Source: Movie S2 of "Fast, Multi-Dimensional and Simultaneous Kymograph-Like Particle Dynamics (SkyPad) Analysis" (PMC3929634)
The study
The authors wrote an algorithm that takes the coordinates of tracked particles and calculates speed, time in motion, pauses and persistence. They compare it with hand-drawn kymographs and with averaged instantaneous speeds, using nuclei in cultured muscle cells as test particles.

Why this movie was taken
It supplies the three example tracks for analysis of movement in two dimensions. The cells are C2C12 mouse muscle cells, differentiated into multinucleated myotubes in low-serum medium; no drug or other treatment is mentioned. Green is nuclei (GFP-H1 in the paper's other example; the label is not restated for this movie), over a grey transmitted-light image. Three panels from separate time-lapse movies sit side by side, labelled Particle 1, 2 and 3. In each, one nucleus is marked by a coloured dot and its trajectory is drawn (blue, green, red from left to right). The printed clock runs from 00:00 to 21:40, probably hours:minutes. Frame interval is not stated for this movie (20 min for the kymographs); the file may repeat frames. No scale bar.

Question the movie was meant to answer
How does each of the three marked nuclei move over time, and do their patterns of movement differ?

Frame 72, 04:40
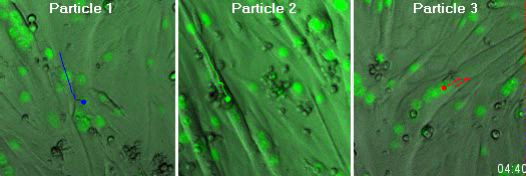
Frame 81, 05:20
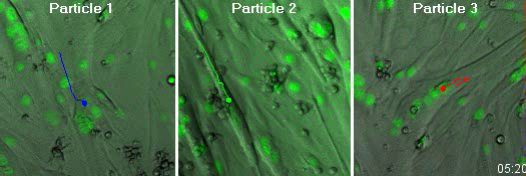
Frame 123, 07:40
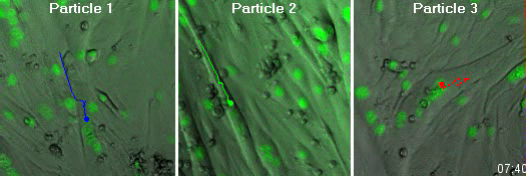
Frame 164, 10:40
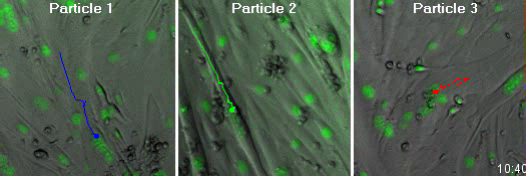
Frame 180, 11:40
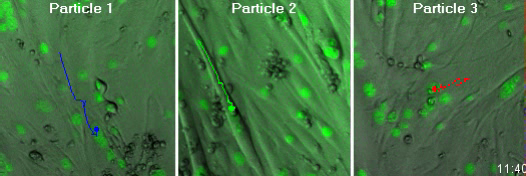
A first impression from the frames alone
A nucleus in a tapering cell shuttles repeatedly, often quickly toward the tip and more slowly back. Frames: the visible nucleus recedes toward the broad end until about 06:40, advances toward the tip by about 08:20, and recedes until about 11:20. It advances again by about 13:20, recedes until about 15:20, jumps forward between 15:40 and 16:00, then drifts back beyond 17:40. At least two of the three forward legs are faster than the return that follows. The notes report single legs (07:40, 10:40, 12:40, 16:00) but not a repeating cycle. Inference: a sawtooth of this kind could arise if one motor direction acts in bursts and a steadier pull or elastic recoil restores position, or if the cell tip extends and contracts in cycles. Caveat: the nucleus goes under dark rounded bodies and nears the edge of the inspected region, so more than one nucleus may be involved.

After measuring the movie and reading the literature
One muscle-cell nucleus shuttles, faster out than back
In a cultured muscle cell, one unmarked nucleus ran toward the cell's pointed end and back three times in about twelve hours, each time faster outward than on the return that followed; what drives it was not tested.

What could not be tested comes first: with no membrane, microtubule or motor label and no perturbation, the cause of this movement is unknown. The claim concerns one nucleus in one cell and three cycles.

Muscle nuclei are moved along growing myotubes by microtubule motors, and the source paper uses them to test tracking software. In the middle panel an unmarked nucleus in a tapering cell shuttles repeatedly. After collapsing the file to its 66 real time points, a kymograph along the cell shows a sawtooth. The nucleus recedes until about 06:30, runs 59 um toward the tip by 08:00, drifts back by 11:20, runs out 40 um by 13:20, recedes until 15:40, jumps out again by 16:20, and settles at the broad end. The first reader's times are right to within about one time point.

In 3 of 3 cycles the outward leg was faster than the return: 0.74, 0.50 and 0.59 um/min against 0.27, 0.28 and 0.24 (scale inferred from Fig. 2). Against a fixed rule, the first recession was as fast as an outward leg (0.51), and the third outward leg is mostly one 20-minute step. Outward legs shorten, but the last two returns are equal.

Drift is at most 1.5 px. One nucleus can be followed through each turn, although it touches the title lettering at the first and is dim beneath a dark body at the second.

Of the reader's two mechanisms, tip extension and contraction has no support: structure ahead of the nucleus shifts about half a pixel per step, uncorrelated with it. That measure partly includes a neighbour's static debris and its positive control was weak (correlation 0.28), so this is unlikely rather than refuted. Motor bursts against a steadier or elastic pull are untested. A local thickening travels with the nucleus, so a small crawling cell remains a serious rival. A neighbouring nucleus partly moved the same way near 12:00, but not in the other cycles.

Such repeated turning is uncommon here: of 69 linked tracks, this one had 4 reversals, four had 3 and 64 had 2 or fewer. Movie S1 does not show it but is short.

The paper does not mark or plot this nucleus; its kymographs show one to three reversals, and its text treats oscillation as pausing. The nearest work opened shows oscillating nuclei in elongated glioma cells at similar speed; dynamic movement of muscle nuclei is long known. What remains new is one muscle example with faster outward legs. The literature search was limited, and Wilson and Holzbaur 2012 was not opened.

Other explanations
1. A small cell crawling back and forth on or along the process (about 25%). For: thickening moves with the nucleus; the speeds are plausible for myoblasts (established knowledge). Against: the process looks continuous beyond the nucleus. Not excluded.
2. Local contraction or flow carrying the nucleus, or pulling from the part of the cell outside the frame (about 10%). For: thickening moves too. Against: little movement of structure ahead of the nucleus.
3. Tip extending and contracting in cycles (about 5%). Against: no tip cycle seen. But the tip is partly hidden by the neighbour's granular tail until about 15:40, so this is unlikely rather than refuted. By eye it shortens late, from about 16:40-17:00, as the nucleus settles at the broad end.
4. Different nuclei making successive legs (about 5%). Against: one continuous track. Lettering and a dark body leave some doubt.
5. Drift or repeated frames (under 1%).
Across these: chance. The nucleus was picked from about 70, with three cycles; no random-walk null was run, so chance reversals of a persistent mover are not excluded.

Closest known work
Nearest opened: PMC3972233 (passages). C6 and U87 glioma cells made bipolar on printed patterns show oscillating nuclei (C6, dynein-dependent) or coupled nucleus and cell (U87, actomyosin-driven); C6 control median speed 29 um/h, about 0.48 um/min. Same: repeated shuttling along a slender cell at similar speed, and the same nucleus-or-cell question. Differs: glioma on patterns. Left as new: one example in a muscle cell, with faster outward legs; whether that paper reports asymmetry elsewhere was not checked.
PMC3859928 (passages): review of dynamic, microtubule-dependent movement and rotation of muscle nuclei, citing Capers 1960, Englander and Rubin 1987, and Wilson and Holzbaur 2012 (PMC3482321, not opened, the most important gap). No repeated sawtooth in the passages read.
PMC8500715 (passages) and PMC13518885 (passages): control myonuclei alternate movement and pause at median 0.16-0.27 um/min; no repeating cycle in the passages read.
PMC5640514 (passages): simulation with kinesin and dynein on myotube nuclei; no oscillation in the passages read.

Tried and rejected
Drift and repeated frames. Nuclear swap at the first two turns. Tip cycling: no sign, but the measure is imperfect because the patch includes a neighbour's static material. A neighbouring nucleus, in brightfield, turns toward the tip end at about 11:40-12:40, overlapping the second outward leg, which hints at a shared influence there; it does not follow the other cycles. Left-strip flow measure too noisy to use. Same pattern sought in Movie S1 and in the 18 kymographs, not found.

